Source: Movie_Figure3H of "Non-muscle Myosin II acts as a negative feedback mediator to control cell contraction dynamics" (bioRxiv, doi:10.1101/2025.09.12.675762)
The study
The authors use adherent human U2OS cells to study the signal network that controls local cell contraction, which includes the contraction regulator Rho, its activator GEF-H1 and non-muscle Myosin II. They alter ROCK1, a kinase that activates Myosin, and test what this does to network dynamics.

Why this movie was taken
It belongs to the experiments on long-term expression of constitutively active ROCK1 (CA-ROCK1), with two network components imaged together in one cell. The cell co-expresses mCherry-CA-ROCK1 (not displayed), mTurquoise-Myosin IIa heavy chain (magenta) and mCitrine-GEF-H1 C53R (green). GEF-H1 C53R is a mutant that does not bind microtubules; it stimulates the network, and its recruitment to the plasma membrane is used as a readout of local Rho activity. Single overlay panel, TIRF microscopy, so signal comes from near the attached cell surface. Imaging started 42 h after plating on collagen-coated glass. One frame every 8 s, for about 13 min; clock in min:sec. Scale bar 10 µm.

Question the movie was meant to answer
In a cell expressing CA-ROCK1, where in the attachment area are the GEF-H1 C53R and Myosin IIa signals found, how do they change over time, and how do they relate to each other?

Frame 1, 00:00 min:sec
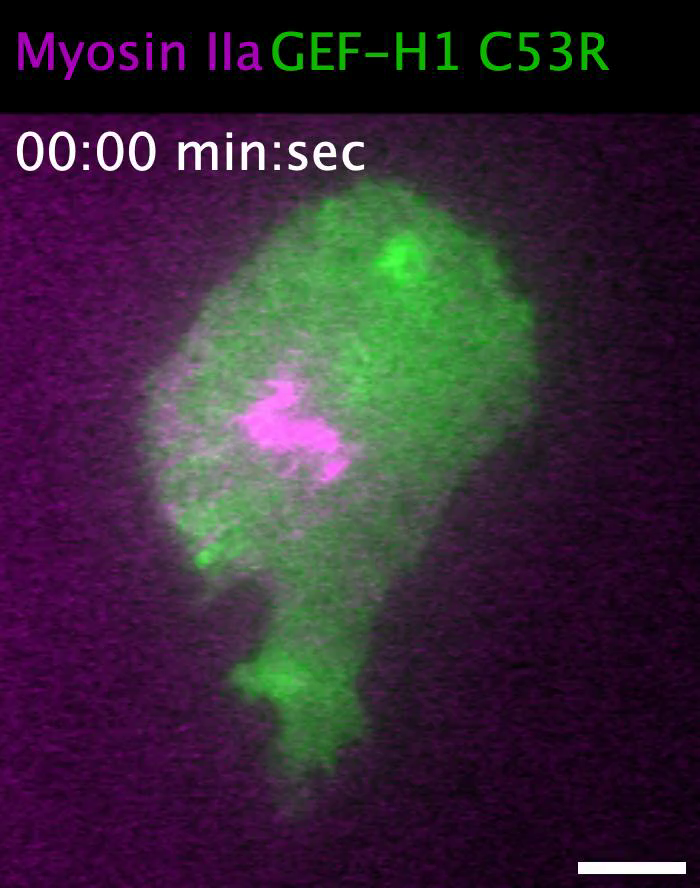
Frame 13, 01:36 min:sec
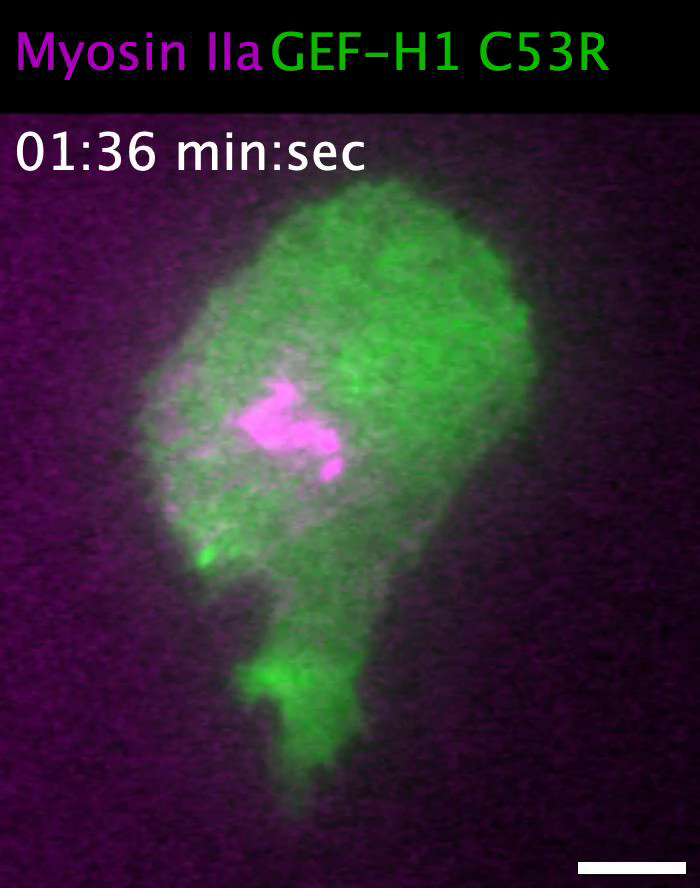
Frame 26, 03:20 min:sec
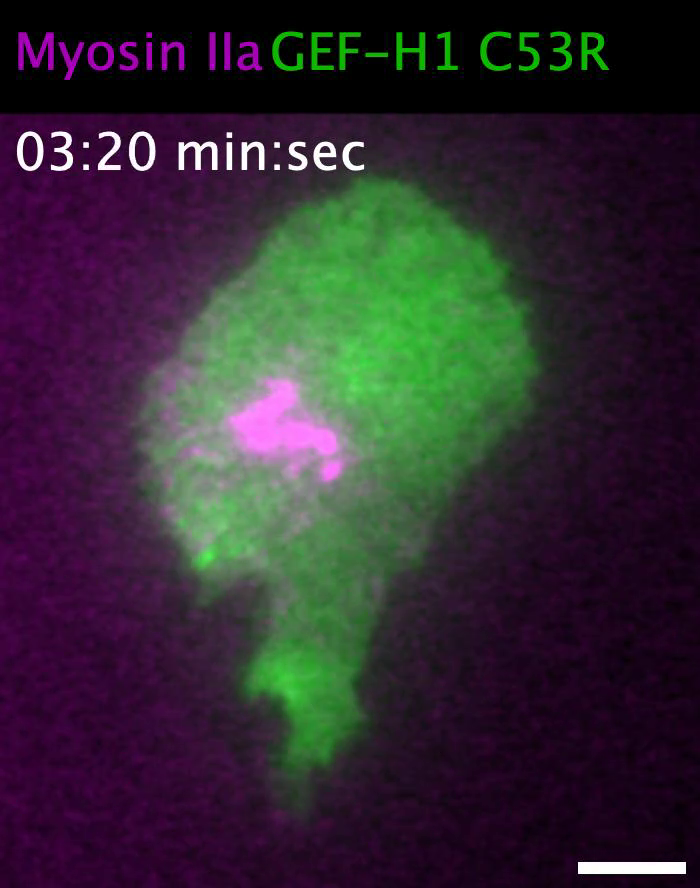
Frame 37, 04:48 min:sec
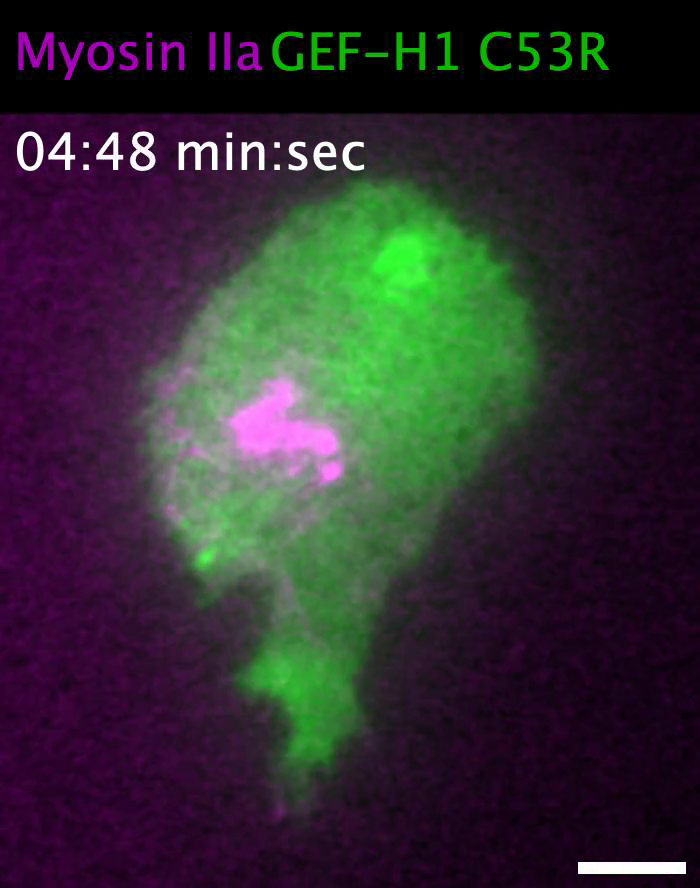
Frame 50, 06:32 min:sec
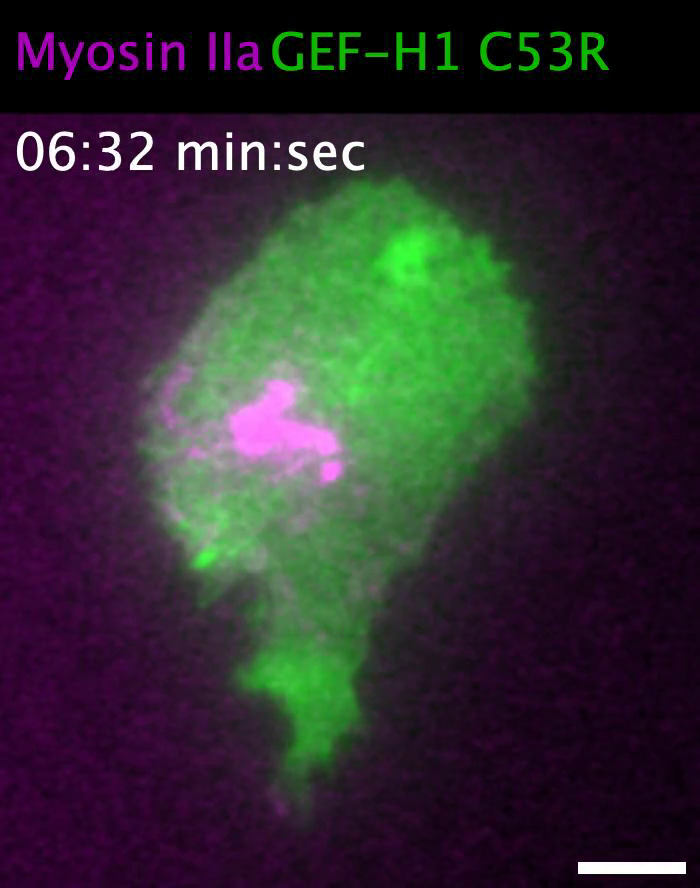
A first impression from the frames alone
GEF-H1 C53R repeatedly fires and switches off at one fixed site with no visible Myosin IIa response. Frames show a patch already enriched at 00:00 that fades by about 01:30, a strong event from about 04:16 to 07:44, and a weak event from about 11:12 to 12:08, all in the same small region. No Myosin IIa enrichment follows in the next minutes. Earlier work on these cells describes Myosin as a delayed inhibitor that ends Rho pulses [PMC7710677]. Inference: amplification and shut-off both survive here without visible local Myosin, so another inhibitor (for example a RhoGAP, actin-dependent inhibition or local GEF-H1 depletion) may end the pulses while CA-ROCK1 traps Myosin elsewhere. Alternatives are Myosin too sparse to see on this display scale, or a recurring membrane fold.

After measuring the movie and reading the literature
Cell-edge GEF-H1 pulse ends without visible myosin
In one cell carrying an always-on ROCK1, the Rho activator GEF-H1 switched on and off three times at one spot near the edge, and its one strong, complete pulse ended without the Myosin IIa rise that followed every strong pulse measured in one control cell.

The deciding tests are missing: this movie cannot show what ends a pulse, and only one cell carries CA-ROCK1, GEF-H1 and Myosin together. One strong, complete pulse carries the claim.

In control U2OS cells a GEF-H1 pulse is followed by Myosin IIa, thought to shut it down. Always-active ROCK1 gathers Myosin into one focus. The first reader noticed that far from this focus GEF-H1 still pulses and stops.

The pulses are real. One site, 6 µm inside the edge and 19 µm from the aggregate, is bright at the start, pulses strongly from about frame 32 to 60 and weakly near frame 88. Centres agree within about 2 µm. The CA-ROCK1 channel, shown only in Fig 3I, has no matching band, so a membrane fold is unlikely.

In the strong event, with GEF-H1 up about 65%, Myosin changes by -1.2 +/- 0.4 levels and stays negative at every delay and region size tested. A 20% rise would have been seen. In the one control cell, all 17 ROI-pulses this strong were followed by at least a 1.1-fold Myosin increase over baseline; these share a few true pulses.

The other two events are weak evidence. The first is cut by the movie start. After the first and third, a larger region shows small Myosin gains, up to about 9%. Nine of 23 weak control ROI-pulses also had little Myosin response, so the third event is ordinary.

The source plots these pulses and the dark Myosin kymograph in Fig 3H-I, and argues that pulses survive where Myosin is depleted. What remains new is a measured limit on the Myosin response in one pulse. It need not contradict the paper: its model still pulses until about 90% of Myosin is removed (Fig S1). Residual or unlabelled Myosin is therefore the most likely brake.

So the reader's observation holds, and amplification without visible Myosin is supported for one event. A second inhibitor is untested. An actin-linked one is disfavoured by timing and scarce Myo9b; simple GEF-H1 drain is not suggested by the rising surround, though GEF-H1 is limiting in the lab's model.

Another CA-ROCK1 cell also pulses at one edge spot and a third showed no obvious pulse; neither has a Myosin channel. The original 2017 network paper could not be opened. Deciding experiment: GEF-H1 pulses with labelled endogenous Myosin IIa and IIb in many CA-ROCK1 cells, with acute Myosin inhibition.

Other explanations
1. Membrane fold or approach to glass: unlikely (5%). No pulse in the CA-ROCK1 kymograph, none in Myosin, drift negligible. No inert membrane marker exists for this cell.
2. Weak pulses simply recruit little Myosin: likely sufficient for event 3 (GEF-H1 up roughly 25%) and perhaps for event 1, since 9 of 23 weak control ROI-pulses also show under 20% Myosin. It does not explain event 2.
3. Label too sparse: display floor does not clip the site and a 20% rise would be seen, but unlabelled Myosin IIa, IIb, or activation without accumulation are not excluded.
4. Another inhibitor (RhoGAP, actin-linked): no direct evidence, about 20%. Against: Myo9b is very low in U2OS; actin does not rise on ROCK1 recruitment; actin-linked shut-off gives periods near 0.5 min, strong and weak events here are about 6 min apart.
5. GEF-H1 depletion: the surround rises from 155 to 167 at onset, which speaks against a simple drain; GEF-H1 is limiting in the published model, so not excluded, about 15%.
6. Bleed-through: the strong green pulse leaves no positive trace in magenta.

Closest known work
Nearest: the source preprint 10.1101/2025.09.12.675762 (opened): same cell and pulses, Myosin-dark kymograph. Left as new: a measured limit on the Myosin response in one strong pulse, against the control cell.
PMC7710677 (passages opened): same U2OS network, Myosin as slow local inhibitor, GEF-H1 limiting, Myo9b negligible; no CA-ROCK1 in passages read.
PMC13646499 (passages opened): locally recruited CA-ROCK1 does not recruit Myosin though it contracts cells globally; does not test pulse ending.
PMC10724141 (passages opened): peripheral Rho in protrusion-retraction, Myosin feedback only suggested.
PMC11966648 (abstract only): theory of this network.
Graessl 2017 (original paper on these pulses): not available, a real gap in the novelty check. Myosin-independent Rho pulses in oocytes and C. elegans are cited by the source.

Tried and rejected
Missing tests that cannot be run here: raw unsaturated channels, active-Rho sensor, inert membrane marker, endogenous Myosin IIa/IIb, more CA-ROCK1 cells, Myosin or RhoGAP perturbation.
Withdrawn after checking: (a) that all three events are good evidence - events 1 and 3 are not; (b) that the model conflicts with Myosin-poor pulses - Fig S1 shows it tolerates them to about 90% loss; (c) pulse length as evidence for a weak brake - event 2 is 159 s wide but clipped, event 3 is 50 s, and control ROI-pulses reach 190 s in weak ones, 110 s in strong ones.
Against my reading: small late Myosin increases after events 1 and 3 in the larger ROI. Event 2 has a slight Myosin dip (-1.2 +/- 0.4), not interpreted.
Rejected artefacts: duplicates, drift, bleed-through, fold. The highest-variance ROI of Figure3D_middle was edge retraction (r 0.99 with CA-ROCK1).

